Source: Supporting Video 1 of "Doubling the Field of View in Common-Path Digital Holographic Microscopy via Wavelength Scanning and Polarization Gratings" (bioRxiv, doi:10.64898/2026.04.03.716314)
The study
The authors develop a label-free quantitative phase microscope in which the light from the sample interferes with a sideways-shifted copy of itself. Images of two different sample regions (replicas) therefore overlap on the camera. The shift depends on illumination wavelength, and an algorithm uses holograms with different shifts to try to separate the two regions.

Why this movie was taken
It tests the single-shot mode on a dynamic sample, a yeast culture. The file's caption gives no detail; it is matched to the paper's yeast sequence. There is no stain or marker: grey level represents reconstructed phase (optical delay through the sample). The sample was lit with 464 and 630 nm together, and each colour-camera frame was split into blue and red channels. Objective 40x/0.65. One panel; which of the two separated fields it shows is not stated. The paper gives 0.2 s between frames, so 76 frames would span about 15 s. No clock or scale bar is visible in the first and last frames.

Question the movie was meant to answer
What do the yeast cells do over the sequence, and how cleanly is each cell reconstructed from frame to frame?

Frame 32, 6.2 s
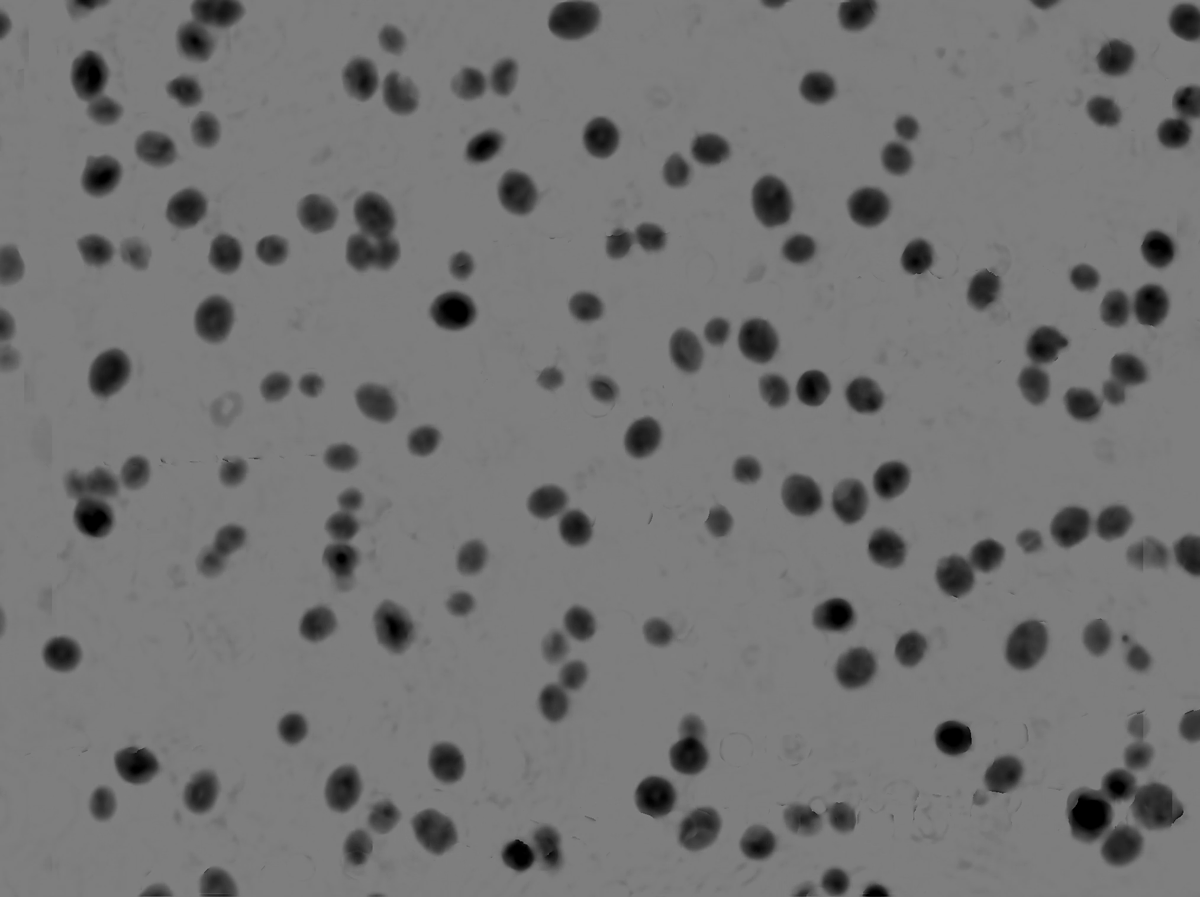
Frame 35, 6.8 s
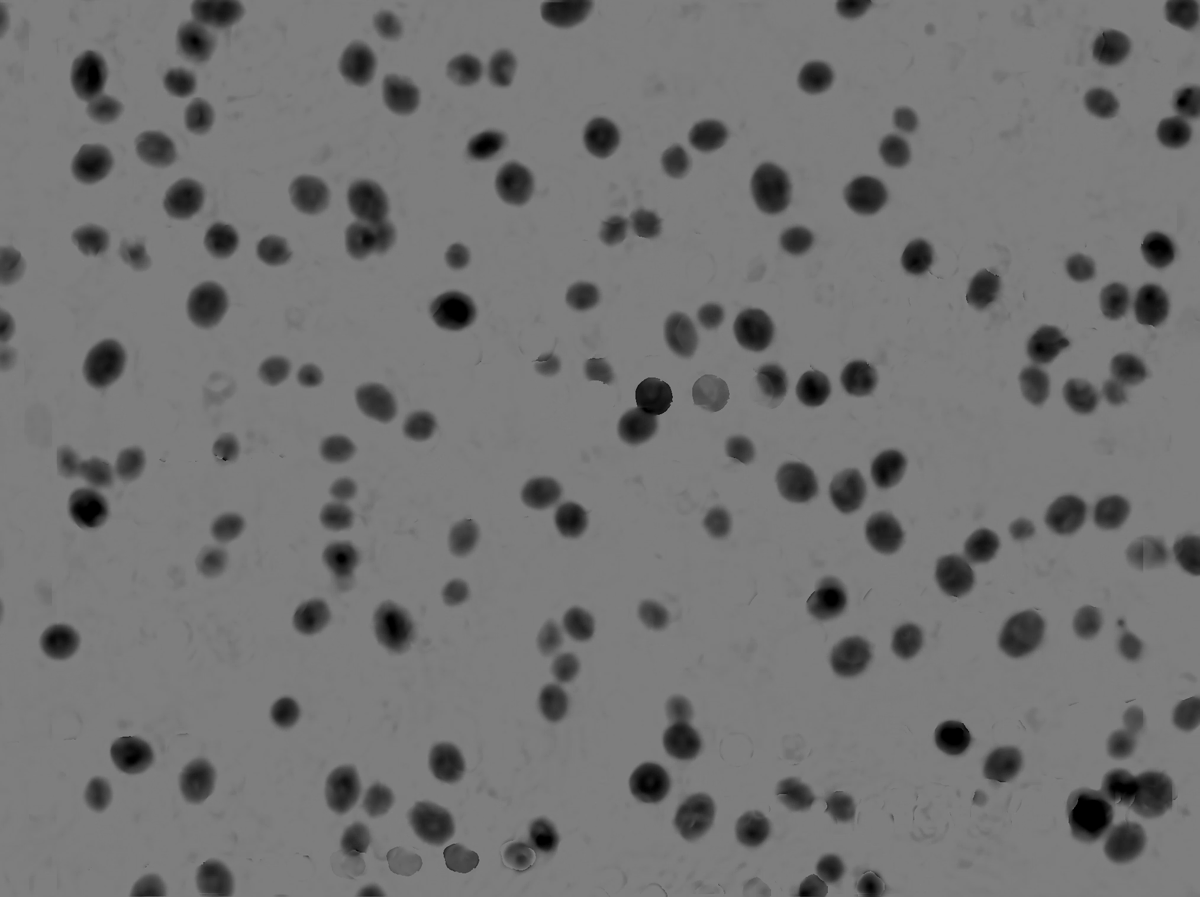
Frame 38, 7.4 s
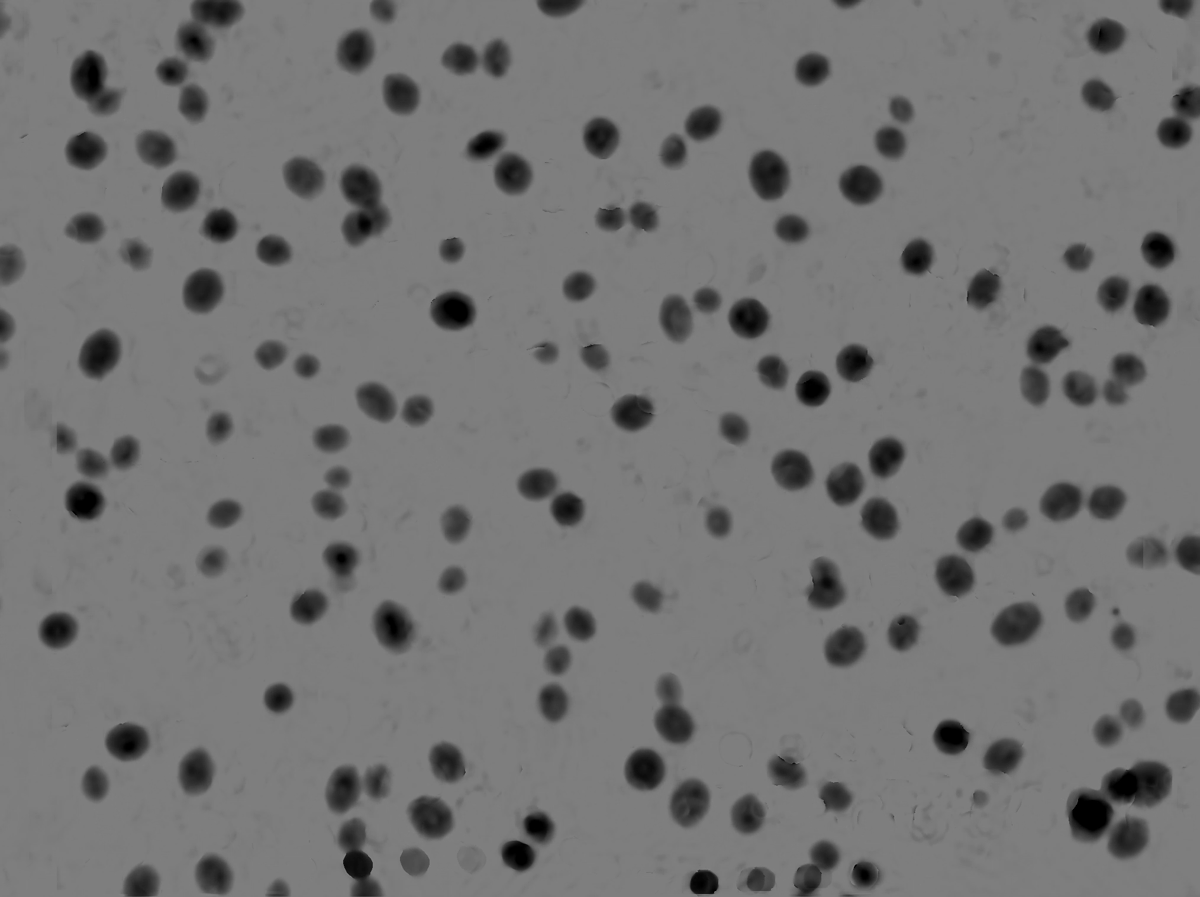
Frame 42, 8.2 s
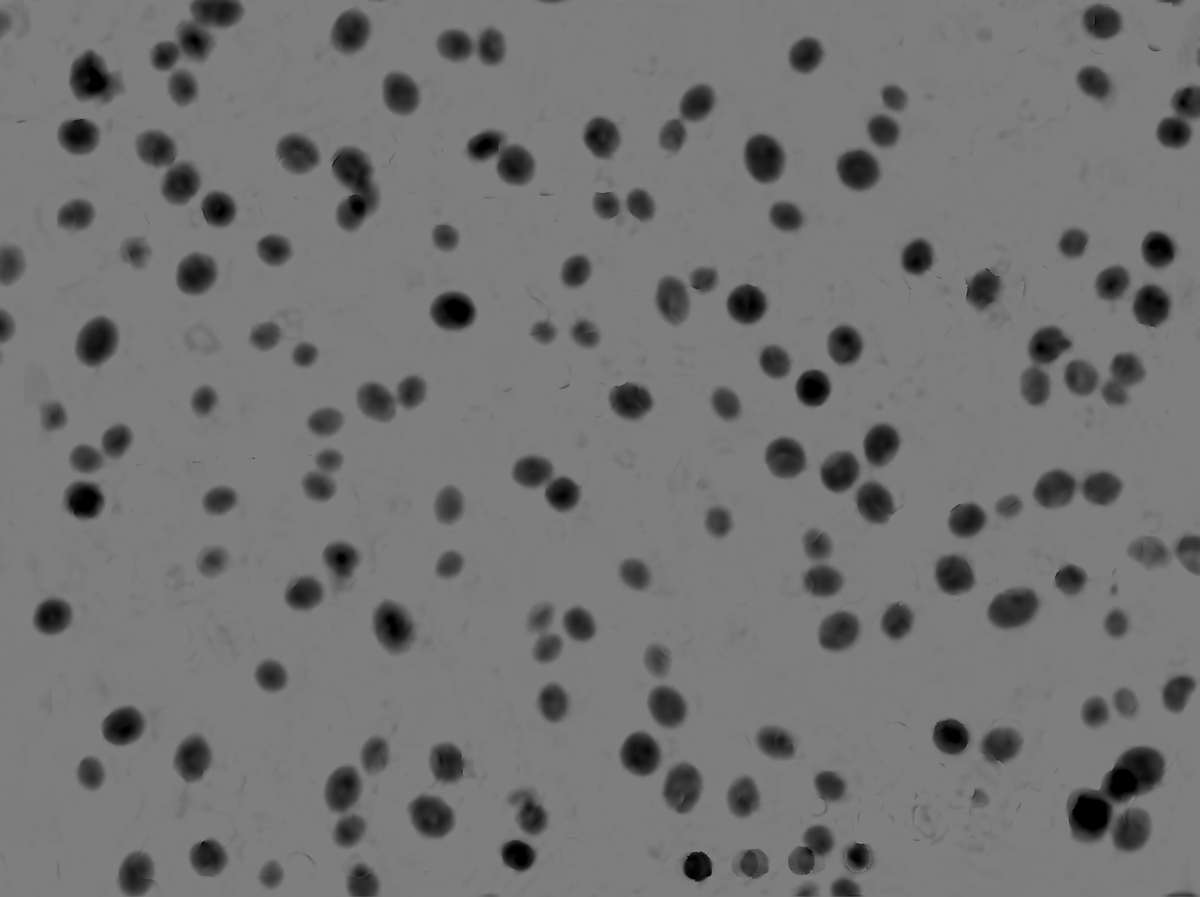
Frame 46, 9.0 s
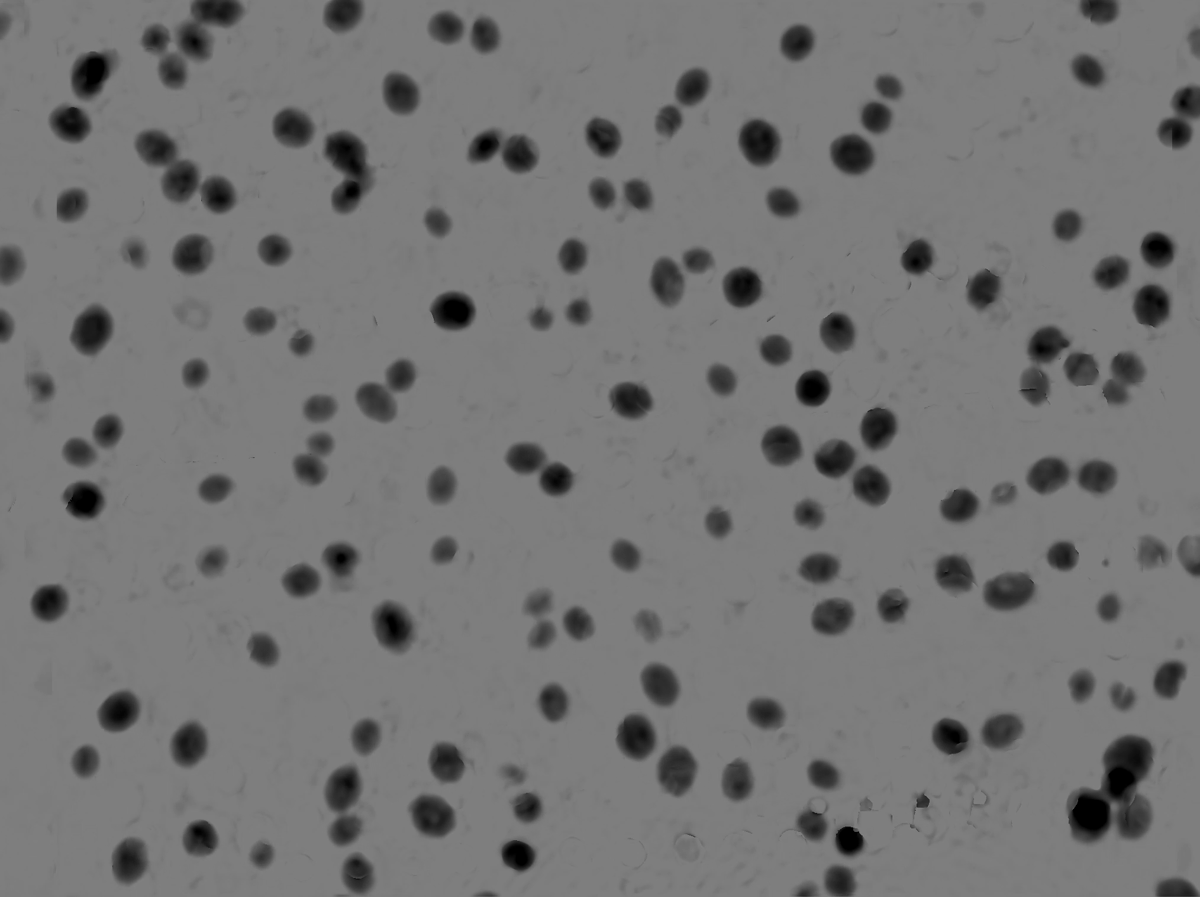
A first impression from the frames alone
Two mirror-image failure modes from one cell. The same stuck cell fails in two ways. As a pale ring (6.0, 6.4, 14.0 s), its discs lie at about 1, 2 and 3 spacings and fade away from it. When it stays whole (9.8, 13.2, 13.6 s), they lie at about 0.8, 1.8 and 2.8 spacings and darken away from it. In both, the darkest disc is next to a place that lost signal: the source itself, or a cut cell at about 3.8 spacings at 9.8 s. This explains the opposite gradients the notes left open: one sawtooth-like error may run in opposite directions depending on which copy of the cell is wrongly unwrapped. Missing phase is not obvious where that place is empty background, perhaps because values are clipped.

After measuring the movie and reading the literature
Either image of one cell can fail
In this label-free movie each dense yeast cell is recorded twice, as a dark and a bright copy, and the false grey discs that flash up beside it fade one way or the other, apparently depending on which copy was misread by a whole wave.

Nothing here is yeast behaviour: the finding concerns false cells made by the reconstruction. The decisive test, looking at each colour channel's unwrapped phase or injecting a jump into the authors' code, cannot be run on what is published.

What is seen. At the lower-right stuck cell, frames 31, 33, 34, 71 and 72 show a pale ring with discs one, two and three 57 px steps to its left, about -55, -21 and -5 grey levels. In frames 50 and 67-69 the cell stays whole and discs lie 0.8, 1.8 and 2.8 steps away, darkening outward: -13, -45, -100. In frames 68-69 the two paler discs double. One step further, a cell is cut in frame 50, and likewise in 29, 57 and 65. Across the movie a fixed rule finds the whole mode in 26 cell-frames at 8 places and the ring mode in 12 at 6 places; six control geometries give 2-4 raw hits each. Three places show both modes; the cell at (518,854) changes from ring to whole between frames 35 and 37.

Why two directions? The sample is overlapped with a shifted copy of itself, and Figs 9b and 9c show mostly the same cells, about 217 px apart. Shear grows with wavelength, so the 57 px step predicts a blue shear of 158.5 px. In 12 of 12 measured whole-mode frames an intact dense cell lies 160.8 +/- 2.4 px from the darkest disc. Faint residues left of dense cells peak at 160 px and weakly at 200-210 px, without such peaks to the right.

In a simulation with my own solver, a one-cycle blue error on the dark copy gives the ring mode, and on the bright copy the whole mode. The missing bright discs need a sign constraint, matching the one-sided grey levels and the reader's guess of clipping.

Against this: simulated amplitudes are off by up to about twofold, and a red error on a cell at the lost place mimics the whole mode. Frame 57 fits either.

So the reader's observation is confirmed, and the interpretation is supported for geometry and direction, but the wave jump and the colour are inferred. The paper reports neither mode; it says no additional artefacts arise, and the frames in Fig. 9 show no disc rows. The full algorithm paper was not accessible. This is an artefact, useful for quality control of cell counts and dry mass.

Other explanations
(1) Red also fails sometimes: about 20%. The red-dark rule gave 19 hits; the 14 I could identify were 12 cases where the detector took a whole-mode disc as the source, frame 26 (ordinary cells) and frame 57 (ambiguous); the other 5 fall in whole-mode frames but were not viewed singly. The red-bright rule gave 7 hits at 3 places, ordinary cells or an existing ring row.
(2) Whole-mode rows come from an unrelated cell of the other field: about 4%. Rejected because an intact dense cell lies at 160.8 +/- 2.4 px in 12 of 12 frames.
(3) Misregistration or focus error without a phase jump: about 8%. It may explain the constant faint residues, but not on/off discs within one frame or the doubling in frames 68-69.
(4) Real particles or optical ghosts: under 1%; discs have sharp edges and fixed steps and come and go within one frame.
(5) Compression or repeated frames: under 1%; frame-to-frame change is smooth, 1.9-3.2 grey levels.

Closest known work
Nearest opened: the source preprint. Same: the algorithm and the idea of residual replicas along the shift. Left as new: two opposite gradients, their link to which copy failed, and the 161/217 px geometry.
Its reference 53 (Rogalski et al., J. Phys. Photonics 8, 015018), with the full MRR method, was not found in searches and NOT read; it may already state wrap limits or a sign constraint.
PMC9758159 (passages): shift-differential reconstruction loses spectrum at integer multiples set by the shift; related root of step-periodic error, but smooth mirrors, and no wrap jump in the passages read.
PMC6611769 (passages): sheared common-path holography whose copies do not overlap; no wrap-driven rows in the passages read.
PMC9144696 (passages): describes replica overlay and avoids it optically.
PMC10630357 (abstract only): multi-wavelength unwrapping with doubled field, a possible remedy.

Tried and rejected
I first took the whole-mode rows to come from a neighbour in the other field on the same row by chance; the constant 161 px distance ruled this out. A check failed (missing module) and a check returned nothing; both were rerun. The disc-pair survey of a check also picked up ordinary neighbouring cells and is not used for counts. In a check the source detector also accepted discs as cells, which inflates the red-dark hits. I did not test the jump for exactly 2 pi: display scale, wavelength rescaling and clipping leave it uncertain. An apparent proof of the blue channel from a check was weakened by a check, which shows a red error can mimic the whole mode.

